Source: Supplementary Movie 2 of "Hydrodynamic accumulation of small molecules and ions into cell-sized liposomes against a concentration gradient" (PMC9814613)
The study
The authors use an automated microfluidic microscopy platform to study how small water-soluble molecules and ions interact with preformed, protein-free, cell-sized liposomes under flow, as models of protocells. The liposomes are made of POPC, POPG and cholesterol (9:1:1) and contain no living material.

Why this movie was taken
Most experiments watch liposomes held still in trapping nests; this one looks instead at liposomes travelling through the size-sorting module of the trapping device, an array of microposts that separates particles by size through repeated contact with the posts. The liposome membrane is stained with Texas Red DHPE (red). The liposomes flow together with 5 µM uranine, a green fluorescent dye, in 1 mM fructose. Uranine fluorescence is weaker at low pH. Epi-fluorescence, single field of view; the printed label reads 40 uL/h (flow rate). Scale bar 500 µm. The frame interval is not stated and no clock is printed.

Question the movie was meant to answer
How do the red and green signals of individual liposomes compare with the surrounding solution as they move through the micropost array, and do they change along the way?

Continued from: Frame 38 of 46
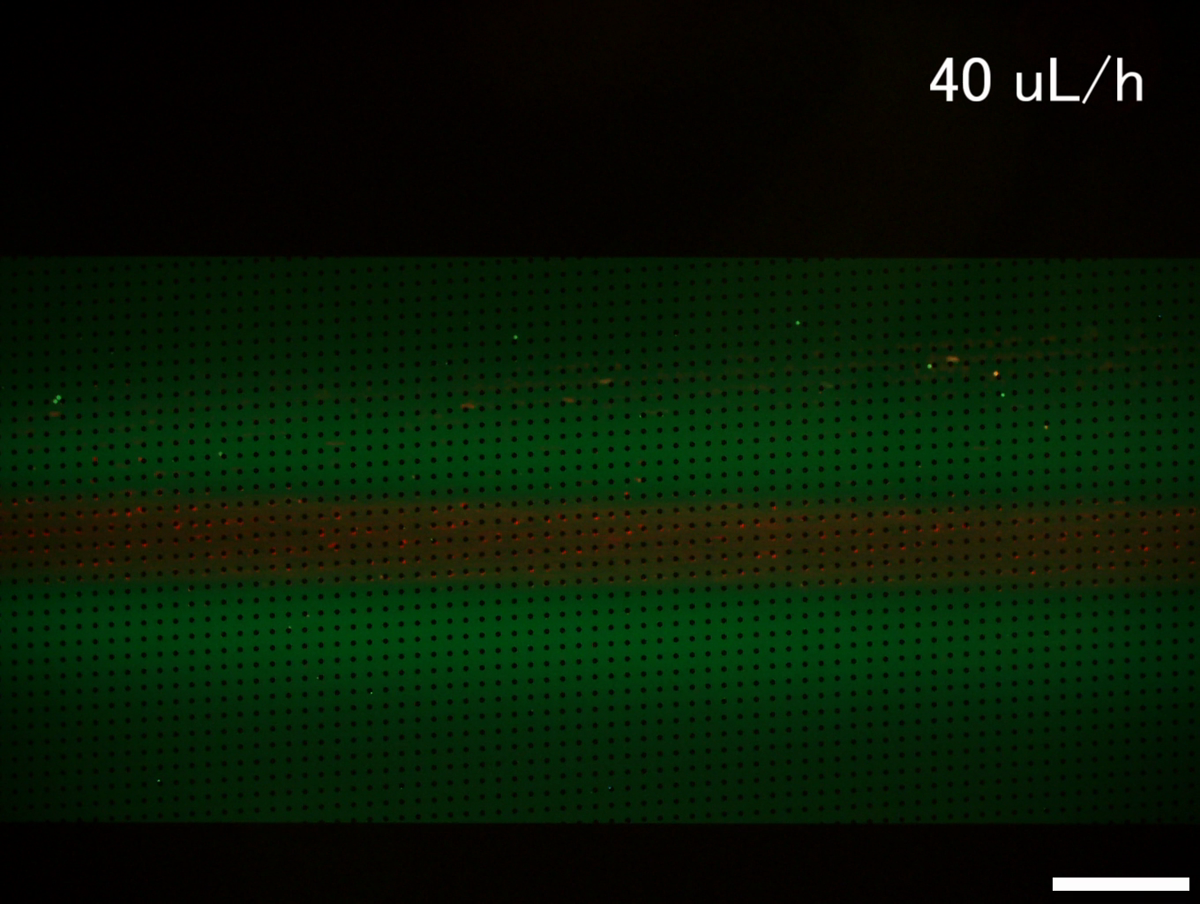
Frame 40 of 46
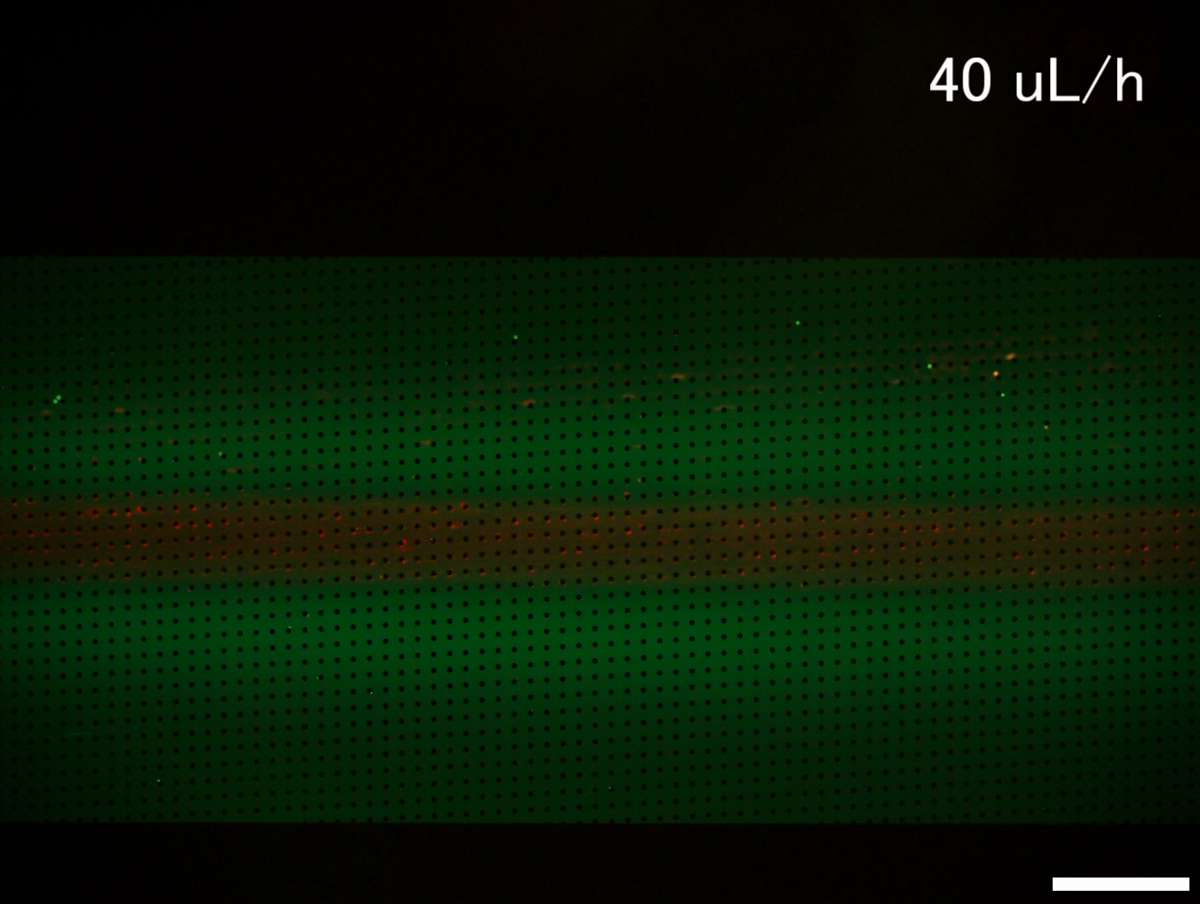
The posts keep sorting the liposomes by speed, though more weakly for the pair that began side by side. The outer one advances about 270 µm and the inner about 225 µm, widening their gap from roughly 130 to 180 µm. The speed ratio slips from about 1.3 to 1.2, so a lasting difference in size or deformability still fits, but post contacts or local flow probably modulate it. Both take nearly equal steps, so the short-then-long rhythm has lapsed again. Outer liposomes still shift outward about 10–20 µm.

The liposome nearer the small-lipid stream covers about 200 µm, then 135 µm, shortening from a faint streak to a compact Texas Red spot without net deflection. That corrects my reading that it simply followed the streamlines: it probably alternates between gliding and being slowed by posts, so its brighter spot need not mean more membrane.

The bright, dye-rich liposome passes outside another adhered particle, leaving it in place, and carries about twice the uranine signal of the surrounding solution. The pair's members stand nearly 40% and about 13% above the solution, each slightly higher than before.

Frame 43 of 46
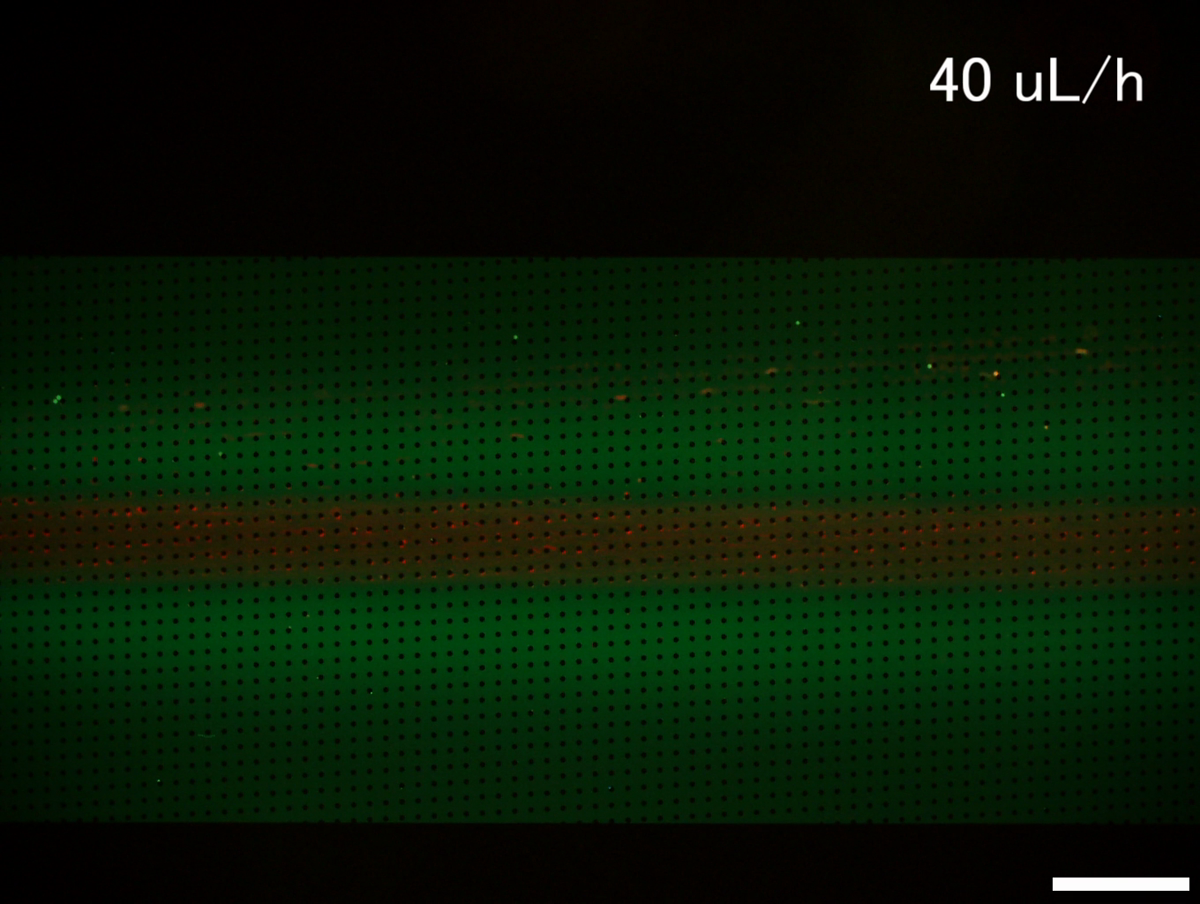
The posts keep sorting liposomes by speed, and two now sharing almost the same lane separate liposome effects from flow effects. The inner member of the earlier pair advances about 285 µm, while a Texas Red-labelled liposome behind it covers about 335 µm, reaching nearly the place its leader occupied at the start. Different speeds along the same path are hard to attribute to local flow, which supports a difference in size, deformability or friction with the posts. The pair's outer member also covers about 335 µm, so the pair's speed ratio holds near 1.2.

All the outer liposomes I can follow take one short step and then two longer ones, again suggesting uneven flow or frame timing; they shift outward about 10–25 µm. What is probably the liposome that had been gliding nearer the small-lipid stream now bumps outward about 25 µm, becoming fainter and longer without slowing, so its dimming need not mean lipid loss. Uranine keeps creeping up in the outer liposomes: the pair reaches about 45% and 18% above the solution, and the one behind about 9%. The gain is small over three frames but has the same direction in all three. The central stream remains dye-poor.

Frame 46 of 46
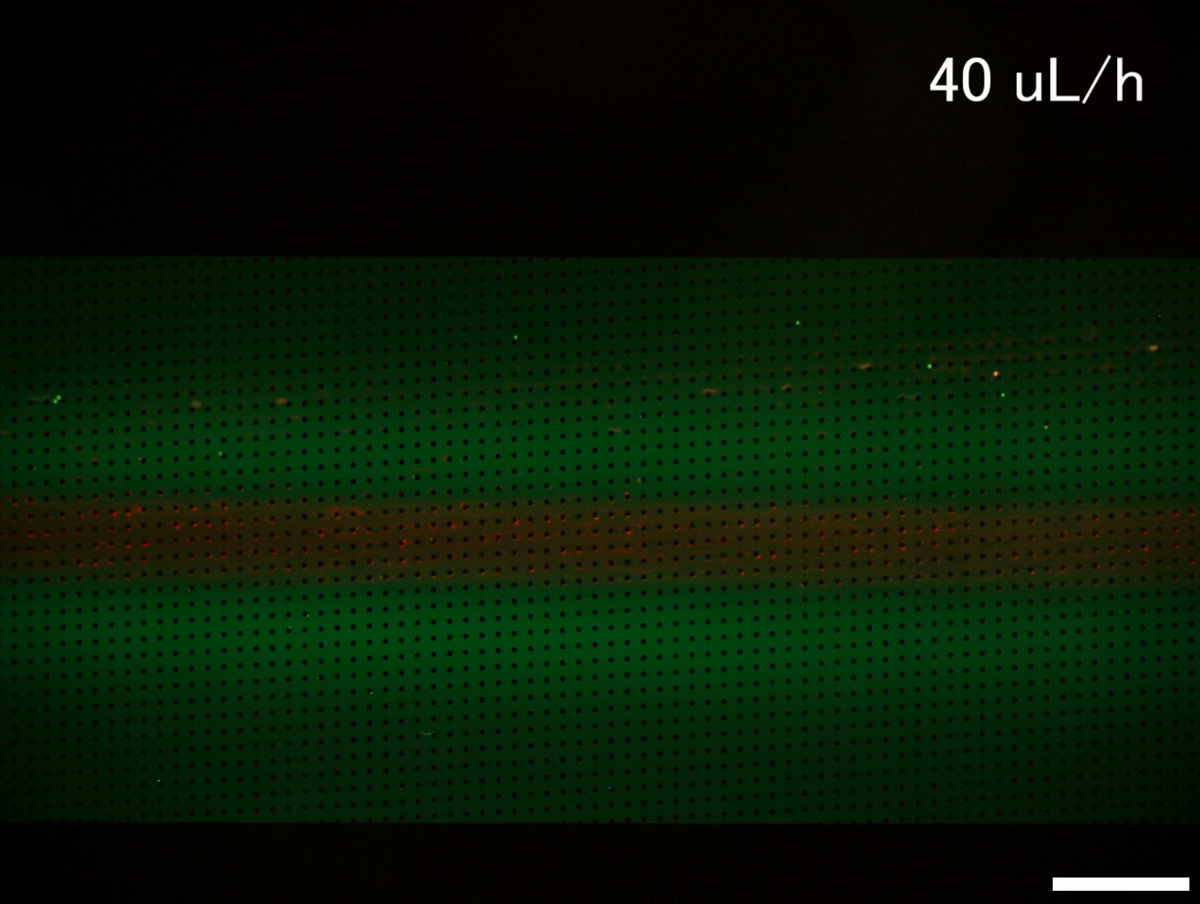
The posts keep sorting the liposomes by speed, right to the end of the movie. The outer member of the long-followed pair advances about 345 µm and the inner about 290 µm, widening their gap from roughly 240 to 295 µm. The liposome behind the inner one covers about 325 µm along almost the same path and closes in, strengthening the case for a lasting difference in size, deformability or post friction. All share a long, short, long rhythm, so uneven flow or frame timing still modulates them together.

A uranine-weighted streak on the opposite side of the small-lipid stream runs about 800 µm without deflecting, probably a small particle following the streamlines. Another enters from upstream near adhered debris, already carrying uranine, so its dye association probably predates this field.

The outer liposomes end with more uranine than they entered with: the pair stands about 55% and 20% above the solution, the one behind about 10%, and the bright, slow liposome about twice the solution. Liposomes nearer the stream remain dimmer than the solution. Dye entering the lumen, dye on the membrane, or a rising internal pH could each produce the gain, and this movie cannot separate them. The central stream stays dye-poor.

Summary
Liposomes carried through the micropost array are sorted by physical means alone, and the outer ones gain uranine signal as they travel. From frame 1 onward, Texas Red-rich, uranine-poor material fills a central stream, probably small liposomes and fragments following the streamlines. Brighter liposomes travel outside it, drifting outward by roughly one part in sixteen of their downstream advance, as expected for repeated bumping. Objects at the stream's edge alternate between gliding and bumping (frames 13–30), so they may be near the critical size or easily deformed. The brightest liposome crosses the whole field, about 4.2 mm, and its uranine rises from nearly level with the solution to about twice it (frames 1–46). A stuck cluster broke up by frame 24 into two mobile particles, each carrying both labels, which then travelled about 100 µm apart. From frames 34 to 46, two liposomes that began side by side separated to about 295 µm. All liposomes shared a rhythm with a short step about every fourth frame, which points to frame timing. None visibly burst. Elapsed time is unknown because the frame interval is not given.

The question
Yes, the signals change along the way. Travelling liposomes exceed the solution in Texas Red throughout. Their uranine starts at or slightly below the solution and climbs gradually in the outer lanes: about 1.0 to 2.2 times the solution in the brightest liposome (frames 1–46), 1.0 to 1.55 and 0.95 to 1.2 in the long-followed pair (to frame 46), and 0.96 to 1.2 in another (frames 1–28). Liposomes still near the central stream mostly stay about 5–10% below it. Several outer liposomes rise while the local solution is nearly constant, and Texas Red does not rise in parallel, so lighting, focus or leak of Texas Red into the uranine channel cannot explain the clearest cases. For liposomes moving into dimmer solution, part of the relative rise may come from that gradient. The movie does not show whether the dye is inside, on the membrane, or simply brighter because internal pH rises.

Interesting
The brightest liposome passes from little excess to about twice the solution's uranine signal. If this is concentration, a protein-free membrane is gathering an anionic dye above its bath level, which simple equilibration would not do. I am confident of the rise, but not its cause. Confocal imaging with a pH-insensitive dye, stopped flow and varied POPG would separate uptake, binding and pH.

The central stream stays uranine-poor across the whole field (frames 1–46). Laminar flow may be preserving a dye-poor liposome suspension, or lower pH may be dimming the dye. I am confident of the pattern, but not the cause. A liposome-free control would help.

Liposomes sharing nearly one lane move at different speeds (frames 43–46), and a side-by-side pair kept a speed ratio of roughly 1.2–1.3 (frames 36–46). Size, deformability or post friction could set this; in red blood cells, stiffness alters displacement in such arrays [PMC4213443]. I am moderately confident that the difference is lasting. High-speed imaging of liposomes with measured diameters and varied cholesterol would test it.

Some particles carry strong uranine with little Texas Red, both adhered and moving (frames 1, 24–34 and 46). They could be aggregates, debris or poorly stained liposomes. I am confident they exist, but uncertain what they are.

